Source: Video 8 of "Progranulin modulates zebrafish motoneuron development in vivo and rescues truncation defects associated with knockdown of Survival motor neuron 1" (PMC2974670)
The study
The authors lower or raise the level of progranulin (PGRN), a secreted growth factor, in zebrafish embryos by injecting morpholinos or mRNA at the 1- to 2-cell stage. They examine the caudal primary motoneurons of the spinal cord and test how embryos behave when touched.

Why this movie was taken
It is the over-expression condition with human PGRN (hPGRN) mRNA, given without a morpholino; the stated dose for over-expression is 100 pg. Companion movies show wild-type, knockdown, co-injected and zebrafish PGRN-A mRNA embryos. The embryos are at 48 hours post fertilisation by the caption (the text says 48 h post injection). Single panel, greyscale transmitted light, with no fluorescent marker; three embryos are in view at the start. A dark pointed object also enters the field; the paper does not name it, but it is presumably the touching tool. Frame interval and scale are not given, no clock is printed, and about half of the 190 frames are duplicates.

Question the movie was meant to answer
How do embryos given extra human PGRN respond to touch, and how do they swim, if at all?

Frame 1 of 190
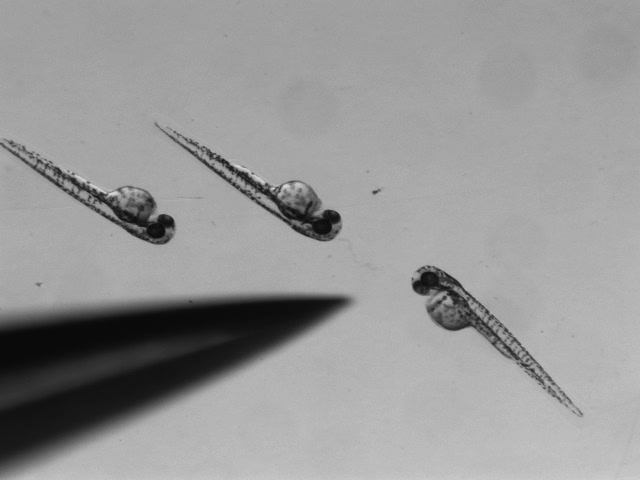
These embryos carry a touch-escape circuit that is now at rest. In 48-hour zebrafish generally, skin touch excites trigeminal neurons on the head or Rohon-Beard neurons in the trunk and tail. These drive hindbrain reticulospinal cells, including the Mauthner cell, and spinal interneurons. Primary motoneurons, among them the caudal primary (CaP) cell supplying ventral muscle in each segment, then release acetylcholine onto fast muscle. One flank contracts in a sharp bend, and alternating left-right contractions follow as a short swim.

Extra human PGRN, a secreted growth factor translated from the injected mRNA, could alter how motor axons grow or branch. The touch test asks whether the circuit still works as a whole; it cannot by itself single out the motoneuron.

All three embryos are out of the chorion and lie tilted on their sides, as fish this age usually do before the swim bladder inflates. Their trunks and tails are straight, with dark eyes, melanophore stripes and a large yolk still feeding them, so the overexpression has not grossly disrupted the body axis here. The probable touching tool lies between them without visible contact, so their stillness says nothing yet about whether they can respond.

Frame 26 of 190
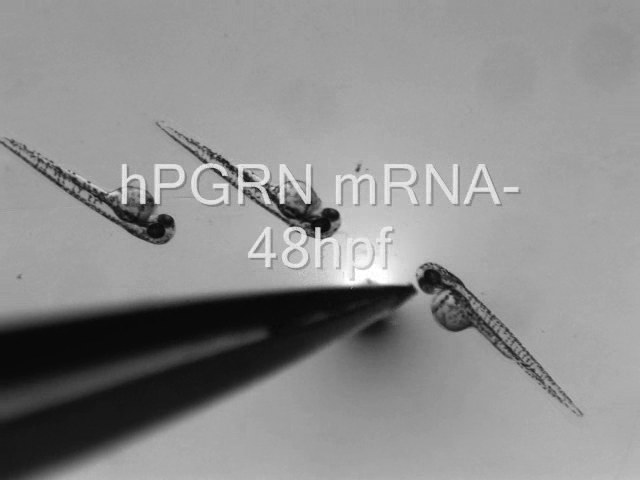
The touch circuit of the third embryo has not yet produced an escape, although the tool reached its head, the skin served by trigeminal neurons. The tip comes to overlap the front of the head early in the interval and stays there for several exposures, then backs off and now sits just short of it. The trunk never shows a C-bend and the tail tip keeps its place.

The head appears displaced slightly away from the tool, the yolk less and the tail not at all. Most of that shift appears as the tip retreats, when the bright and dark halo around it is strongest. A push should instead have been greatest during the overlap, so this is probably refraction through a dimpled water surface rather than a nudge or muscle contraction.

Contact is therefore uncertain: the tool may have lain partly above the embryo, leaving the trigeminal neurons below threshold. A failure further along the circuit cannot be judged yet. The two neighbours also stay still, but they have not been touched.

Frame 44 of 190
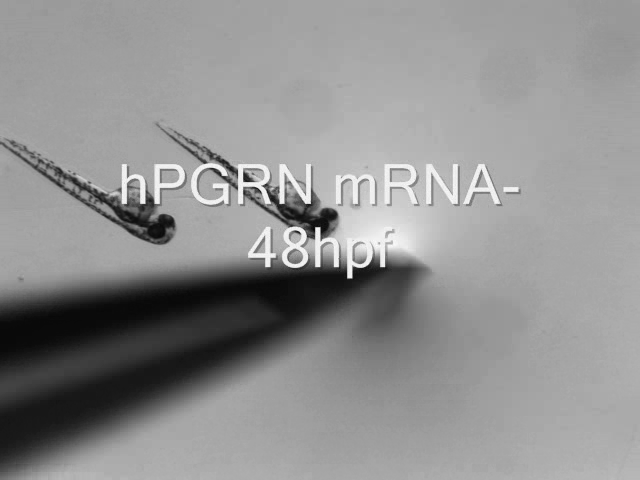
The third embryo's touch circuit now fires, and the fish turns and swims away. The head's earlier apparent shift first vanishes as the surface halo weakens, supporting refraction as its cause. The tool tip advances over the head while the trunk stays straight; then, by the next distinct exposure, the body becomes a blurred, curled mass beside the tip. Next it heads out of the field with its tail smeared to both sides, and by the current frame it is gone.

Its head had faced the tool, and it leaves about 130° off that heading. This fits a Mauthner-type fast turn, though the first C-bend is too quick to resolve. The tail's two-sided smear shows at least one swing to each flank within an exposure, as expected if spinal circuits alternate the motoneuron pools. Sensory input, motoneurons and muscle therefore work together in this embryo despite the extra hPGRN.

The earlier stillness is better explained by weak or absent contact than by circuit failure. The untouched neighbours remain still, arguing that a local touch, not a general water disturbance, triggered the escape. Without a time scale, its speed cannot be compared with wild type.

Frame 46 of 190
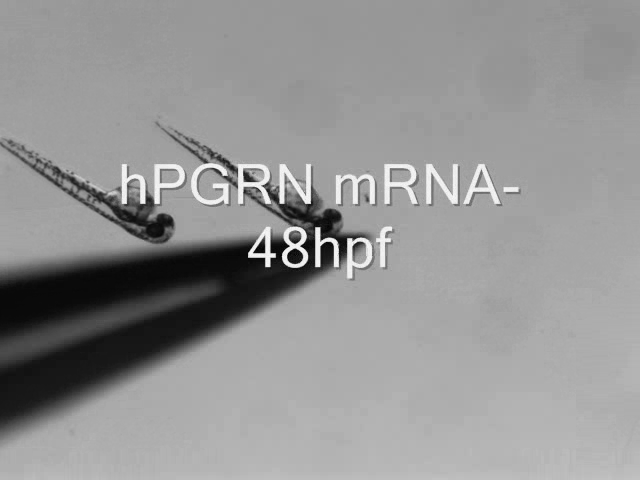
The touch circuits of the two remaining embryos stay quiet: neither bends its trunk or beats its tail as the tool swings back and its tip comes to lie beside, or over, the head of the nearer fish. This skin is supplied by trigeminal neurons, so a firm contact here could drive the same hindbrain escape pathway that the first responder used.

Contact is doubtful, however. The halo around the tip has vanished and the tip is blurred, so the tool has probably been lifted clear of the water surface and lies above the embryo rather than against its skin. The nearer embryo's head appears very slightly displaced, but its body stays straight; the loss of refraction from the dimpled surface, or slight water movement, explains this better than muscle contraction.

The stillness therefore most likely reflects a missing stimulus, and does not show that extra hPGRN has impaired this embryo's sensory or motor neurons.

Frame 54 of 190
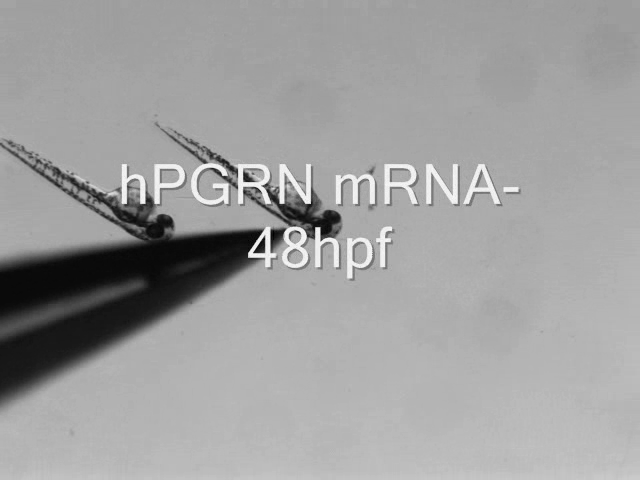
Both remaining embryos stay at rest, with straight trunks, still tails and unchanged position. This suggests that neither has yet received an adequate touch. The tool tip draws back from the head of the embryo it was beside, while its shaft moves up to, and slightly over, the head outline of the other. The tool is also sharpening, so it is probably being lowered toward the fish. Overlap in this view still does not prove skin contact.

The quiet fits the age. In zebrafish generally, the early spontaneous coiling has faded by 48 hours and unprompted swimming is rare. Retinal axons are only just reaching the tectum, and visually driven escapes appear about a day later, so the approaching tool should not trigger escape by sight. Extra hPGRN produces no visible spontaneous motor activity here, but this short interval cannot show whether it alters touch sensitivity or motor output.

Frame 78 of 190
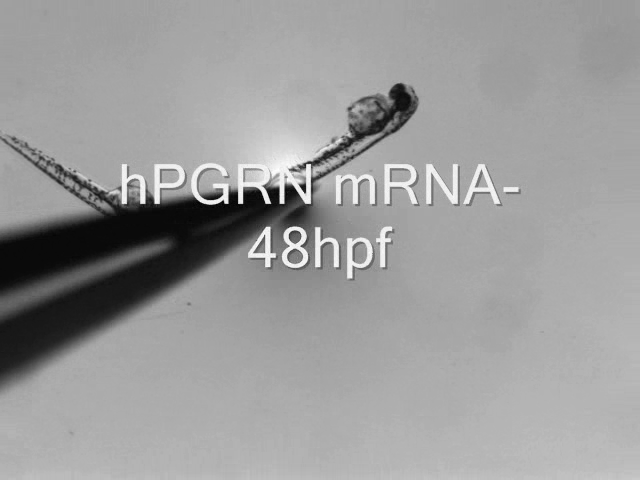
The second embryo now responds to touch, but with a turn and short displacement rather than a swim out of view. As the tool is pressed in beside its head, the body at first stays still; then head and trunk blur, and soon afterward the fish has moved just under a body length and faces roughly 65° away from its old heading, away from the tool. This fits trigeminal input recruiting hindbrain escape neurons and motoneurons to contract trunk muscle, although the initial bend and any tail beats are unresolved.

Both eyes show just after the turn, then the fish settles back in profile with only a slight further shift, suggesting that it rolled upright during the movement and lost that posture when active swimming stopped. The shorter response could reflect a weaker touch, normal variation or altered motor output from hPGRN; these frames cannot separate them.

The tool now reaches its tail, where Rohon-Beard neurons sense touch, without a clear second response yet. The neighbour stays still wherever it is visible.

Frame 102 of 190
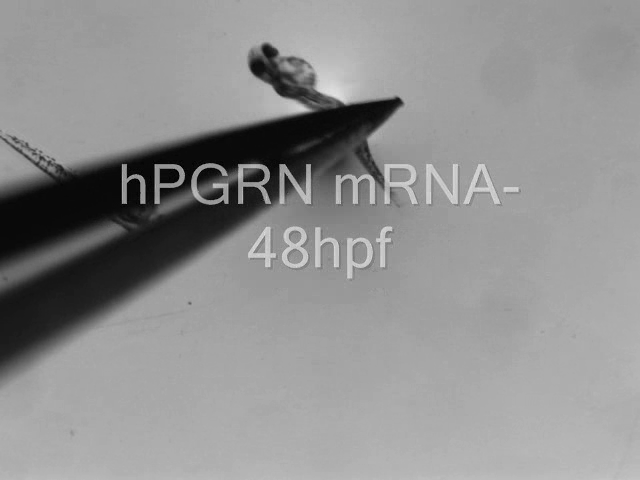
The second embryo's touch circuit fires again, so its short first turn did not leave it exhausted or unable to respond. While the tool passes over its tail and trunk, the fish stays still; its outline only looks kinked where the tool distorts the water surface. Rohon-Beard input there either lacked firm contact or stayed below threshold.

Only after the tip reaches the head does the whole body blur beside it. The head and yolk then emerge across the tool while the tail smears into two limbs on the other side, a sign that it swung both ways. The fish sharpens roughly 100° from its old heading, with both eyes showing and a clear bend between trunk and tail. The delay until head contact suggests trigeminal drive to hindbrain escape neurons. The tail smear, bend and upright roll suggest active use of trunk muscle, although the tool may add to the displacement and the dimpled surface to the apparent bend.

Repeated excitation therefore still reaches motoneurons and muscle under extra hPGRN. The turn direction and first C-bend are unresolved. The neighbour's visible parts stay still beneath the shaft, arguing against a general water disturbance as the trigger.

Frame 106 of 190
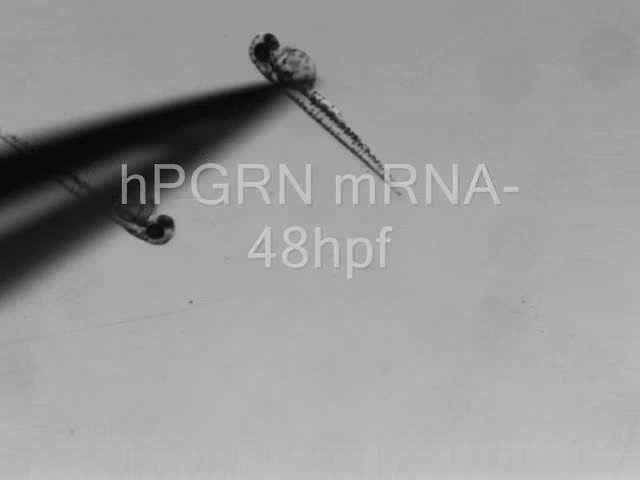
The second embryo's response ends almost at once. Its trunk and tail straighten, and head and tail tip stay nearly where they were, so no swim follows the turn. The bend in the earlier frame was therefore more likely the last flexion of a brief bout, or a bend imposed by the tool, than a point in continuing tail beats. Its head rolls back toward its side, with the two eyes now partly overlapping, as expected once rhythmic motoneuron firing stops and nothing actively holds it upright.

The tool withdraws along the body until its tip overlaps the trunk near the yolk, without evoking a new bend. The surface halo disappears as it does so, suggesting the tip has lifted, so this is probably a missing stimulus rather than a failed Rohon-Beard response. The neighbour's head comes back into view, still and in line with its straight trunk.

Extra hPGRN thus leaves turning possible in this fish; why its bouts stay short remains open.

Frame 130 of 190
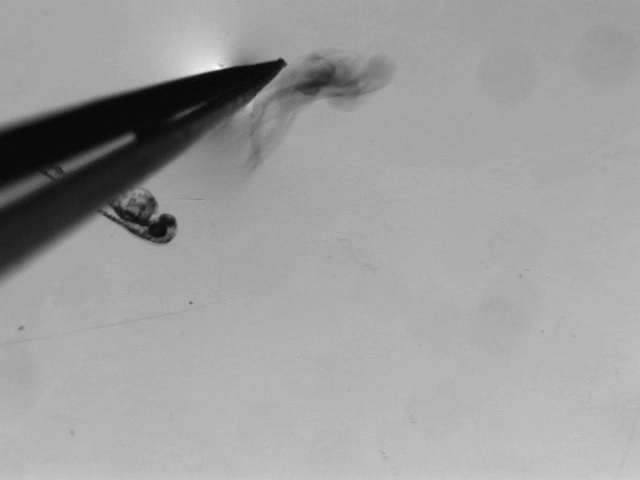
The second embryo's escape circuit fires for a third time, again with the tool at its head. The tool first withdraws from the trunk without evoking a bend, then returns to the head. The surface halo reappears and the tip comes to overlap the head, yet trunk and tail stay straight for about four distinct exposures. Neither entry into the water nearby nor apparent overlap is therefore enough. The wait probably means the tip first lay above the fish or pressed too lightly, and that firmer skin contact, sensed by trigeminal neurons, was the trigger; slow recruitment cannot be excluded.

The whole body then becomes a curved smear with several overlapping outlines. The fainter, fanned end looks like the tail, and the denser mass has moved away from the tip, so the fish is turning away from the touch and has reversed much of its heading. The multiple outlines suggest rapid bending, perhaps with alternating motoneuron activity, although individual beats cannot be resolved.

Neither fatigue nor habituation has silenced this circuit under extra hPGRN. Whether this turn becomes a sustained swim is not yet visible. The neighbour remains still, arguing for a local stimulus.

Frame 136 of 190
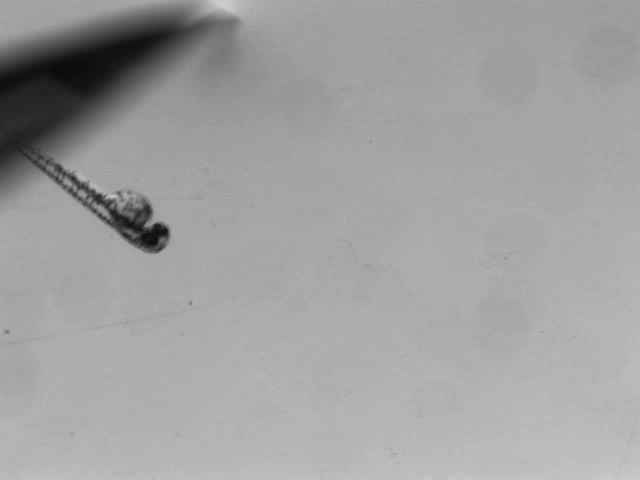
The second embryo's third response becomes a true swim, as the turn away from the tool runs straight into forward propulsion and carries the fish out of view, head first. Its tail smears into two limbs diverging behind a compact head and trunk. A tail beating left and right would leave this pattern, because it lingers at each extreme. Spinal circuits are therefore probably alternating the motoneuron pools on the two flanks, although single beats remain unresolved. Only the tail tip is visible next, and then the fish is gone, within about three distinct exposures.

This weakens the earlier suggestion that hPGRN might limit motor output in this fish: its short bouts more likely reflect weaker stimulation or normal variability, since its motoneurons and fast muscle can sustain propulsion. Two of three embryos have now swum away.

The last embryo stays straight; its slight shift as the tool lifts is probably passive. It has yet to receive a clear touch.

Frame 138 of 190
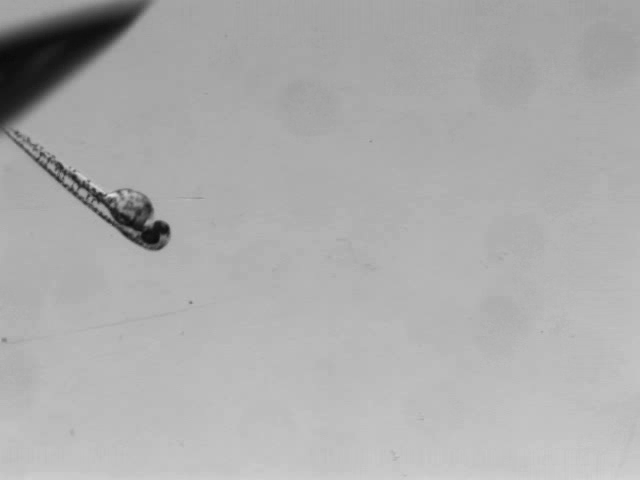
The last embryo's escape circuit stays silent, and its motoneurons are driving no visible contraction. Head, yolk and trunk hold their place, and as the tool pulls back it uncovers more of the tail, which is also straight and still. The tool has moved away without a visible touch to the head, so neither trigeminal nor Rohon-Beard neurons have probably been given a stimulus strong enough to trigger an escape. The fish's failure to keep shifting as the tool retreats supports the earlier reading that its small displacement was passive.

The departures of its two neighbours have not set it off either, so any water disturbance from their swimming was too weak to trigger a visible response. This stillness is the resting state of an unstimulated embryo, not evidence that hPGRN has impaired its circuit; that awaits a clear touch.

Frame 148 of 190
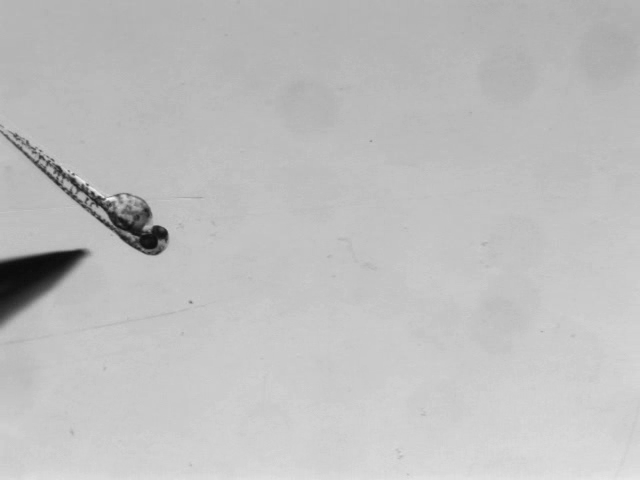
The last embryo's escape circuit is still at rest. The tool tip passes across its tail and trunk to the dorsal side without evoking a bend, but the tip is badly blurred as it crosses and the sharply focused fish lies beneath it. The tool is therefore probably above the embryo, leaving Rohon-Beard neurons unstimulated. The fish's lack of response to the passing shape fits an escape driven by touch rather than sight at this age.

Early in the interval the whole body shifts very slightly and the head may roll a little, with the trunk still straight; the fish then stays put while the tool travels much further. Motoneuron-driven contraction would curve the trunk, so water movement is the likelier cause.

The tip now sharpens beside the back of the trunk, a short distance behind the head, suggesting that it is being lowered, but a gap still separates it from the skin. Touch sensitivity and motor output in this hPGRN embryo thus remain untested.

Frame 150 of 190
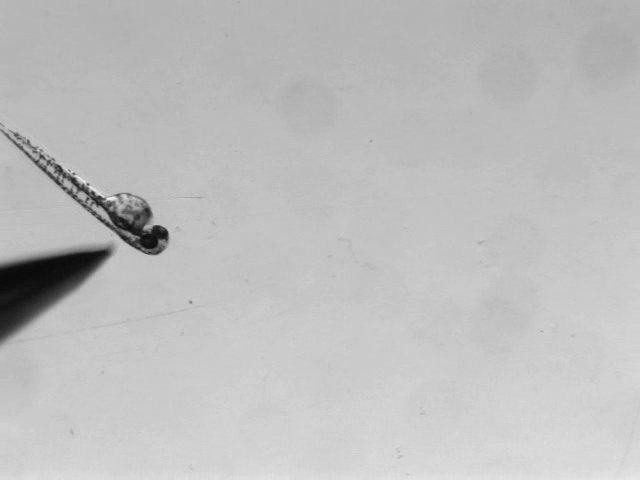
The last embryo's escape circuit remains at rest: head, yolk and trunk keep their place and the body stays straight while the tool advances to the skin just behind the head. A narrow gap still seems to separate the tip from the back, and the tip's soft edge leaves its height uncertain, so the touch neurons have probably not been pressed.

The target is near the border between two sensory territories. In zebrafish generally, trigeminal axons cover the head and drive hindbrain escape neurons, whereas Rohon-Beard axons cover the trunk and can trigger a turn within the spinal cord, through commissural CoPA interneurons (PMC4904276). A touch here could use either route. Lateral-line hair cells, which are beginning to work around this age, might sense water pushed ahead of the tool, but any such input has not reached escape threshold. The continued quiet is a pre-contact baseline and says nothing yet about hPGRN's effect on this fish's motoneurons.

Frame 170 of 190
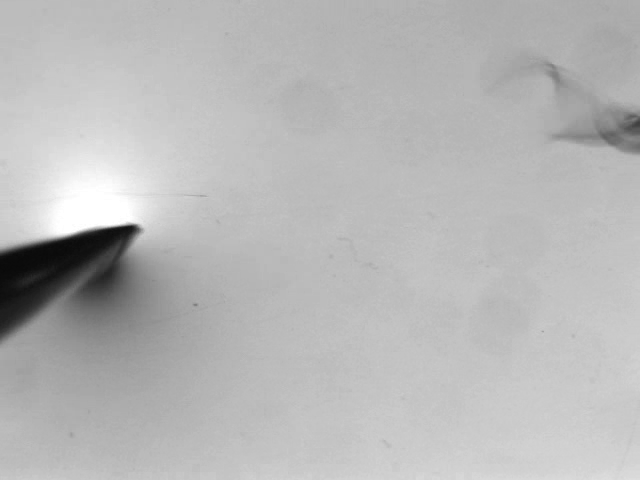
The last embryo's escape circuit finally fires, and the fish swims away across the field. The tool enters the water and its tip comes to overlap the back of the head, near the trigeminal/Rohon-Beard border, yet the trunk stays straight for several frames. Head, yolk and tail then blur slightly, from a nudge by the tool or the first muscle contraction. Next the whole body smears into bends, and an exposure later the fish is well clear, heading roughly 50° off its old course and away from the tool. The delay probably reflects light contact before a firmer push, although slow recruitment cannot be excluded.

The fish then advances about one body length between distinct exposures, and its path curves back to within roughly 20° of its old course. Its smear shows successive curves, then a straighter body with a fanned tail, and a forked tail as the head leaves view. This fits contraction waves travelling tailward as motoneuron pools alternate across the flanks. Such side-to-side bends would be largely hidden in a fish lying on its side, so it has probably rolled upright.

All three hPGRN embryos have now swum away after touch, so the extra growth factor has not blocked this circuit; subtler changes in speed or sensitivity remain unmeasured.

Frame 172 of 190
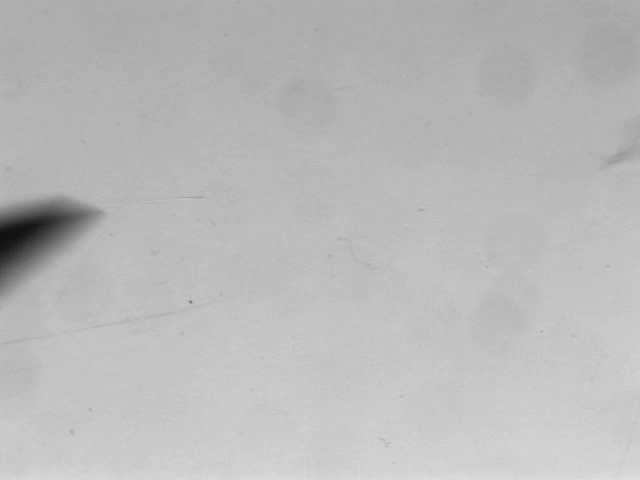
The last embryo keeps moving forward after the touch is over, and only the end of its tail remains at the edge of the view. It made this advance in one distinct exposure, while the tool, already far behind it, was withdrawn and probably lifted clear of the water. No continuing skin contact is therefore driving it. In zebrafish generally, a brief touch can set off a swim bout that hindbrain and spinal excitatory neurons, including V2a interneurons, then sustain, while crossed inhibition alternates the two flanks' motoneurons.

The tail tip now appears as a single oblique smear, ahead of the earlier fork and roughly in line with one of its two limbs rather than midway between them. This fits a tail still bent to one side, but a curved path or a glide after the last beat could look similar with so little of the body in view. The swim thus lasts beyond the initial turn under extra hPGRN, though its full duration and beat rate cannot be measured here.

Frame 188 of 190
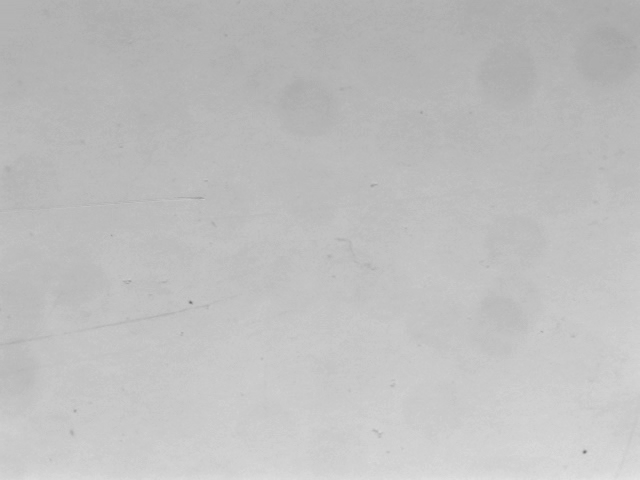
The last embryo completes its departure under its own propulsion: its tail tip is gone by the next distinct exposure and the fish does not return. The tool has left too, and specks left in the water only creep, so bulk flow is unlikely to have carried the fish off. None of the three embryos re-enters; their bouts could have ended just beyond view, so swim duration stays unknown.

Overall, in all three hPGRN embryos the pathway from skin sensory neurons through hindbrain and spinal circuits to motoneurons and fast muscle can drive turning and swimming, although the second left only after its third response. Extra hPGRN therefore does not abolish motor function here. Milder changes in CaP axon branching could be hidden, because other motoneurons share the muscle and a touch test reads their combined output. Injected mRNA also generally declines over days, so how much hPGRN remains at 48 hours cannot be judged from this movie.

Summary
Touch excites skin sensory neurons, trigeminal on the head and Rohon-Beard on the trunk. In zebrafish generally, these recruit hindbrain escape neurons and spinal circuits that alternate motoneuron firing on the two flanks, so fast muscle bends the body and propels it. No clock is given, so times are frame numbers.

At frame 1 three straight-bodied embryos lay at rest. The third stayed still at the first tool approach (frame 26), then turned at about frame 38 and had swum out of view by frame 44. The second made a short turn of about 65° (frames 66-72) and another of about 100° (frames 98-102), stopping by frame 106. At frame 130 it bent rapidly after the tip had overlapped its head for several exposures, and by frame 136 it had swum away. The last stayed still while its neighbours left and the tool passed, probably above it (frames 138-150), then bent at about frame 164 after contact behind the head and crossed the field at about one body length per distinct exposure (frames 166-172). None had returned by frame 188. The sensory-to-muscle pathway therefore worked in all three, with responses of different strength.

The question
The movie answers partly. Embryos given extra human PGRN respond to touch by turning and swimming away: all three did so (frames 38-44, 130-136 and 164-172). The smeared or forked tails fit side-to-side beating. The second embryo made two short turns before its full swim, but this is not special to hPGRN: in the companion wild-type movie one embryo also made a short turn, rested in view, and swam out only after a later head touch. All four wild-type embryos left the field in the end, as all three did here, whereas all five embryos in the zfPGRN-A knockdown movie were still in view at its end. Touch-evoked swimming is thus plainly not abolished and looks broadly like wild type. Whether it is slightly weaker or stronger cannot be judged: frame interval, scale and touch force are unknown, single tail beats are blurred and few fish are shown. The movie does not show CaP axons or hPGRN level.

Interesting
First, visible responses followed tool placement at or just behind the head, whereas passages over trunk or tail evoked none (frames 78-106 and 148). Even at the head the tip usually overlapped the fish for several exposures before it moved (frames 122-128 and 152-160), so overlap is a poor guide to contact and many trunk passages probably missed the skin. Head input might be more effective; elsewhere, stimulating more anterior Rohon-Beard neurons gives larger turns (PMC4904276). Confidence is low. Calibrated touches at both sites, with calcium imaging of trigeminal and Rohon-Beard neurons, would test this.

Second, the second embryo's response grew from short turns to a swim, the opposite of simple habituation. This could be sensitisation, firmer contact or chance; a similar sequence in a wild-type fish makes a specific hPGRN effect less likely. Identical repeated stimuli, filmed at high speed in hPGRN and control siblings, would separate these.

Third, this fish showed both eyes after turning, then settled toward its side (frames 70-78 and 102-106). Rolling upright during activity is moderately likely, and could reflect vestibular control of trunk muscle; tool pushing is an alternative. Filming from two angles during contact-free water-jet stimulation, with and without utricular otoliths, would test it.

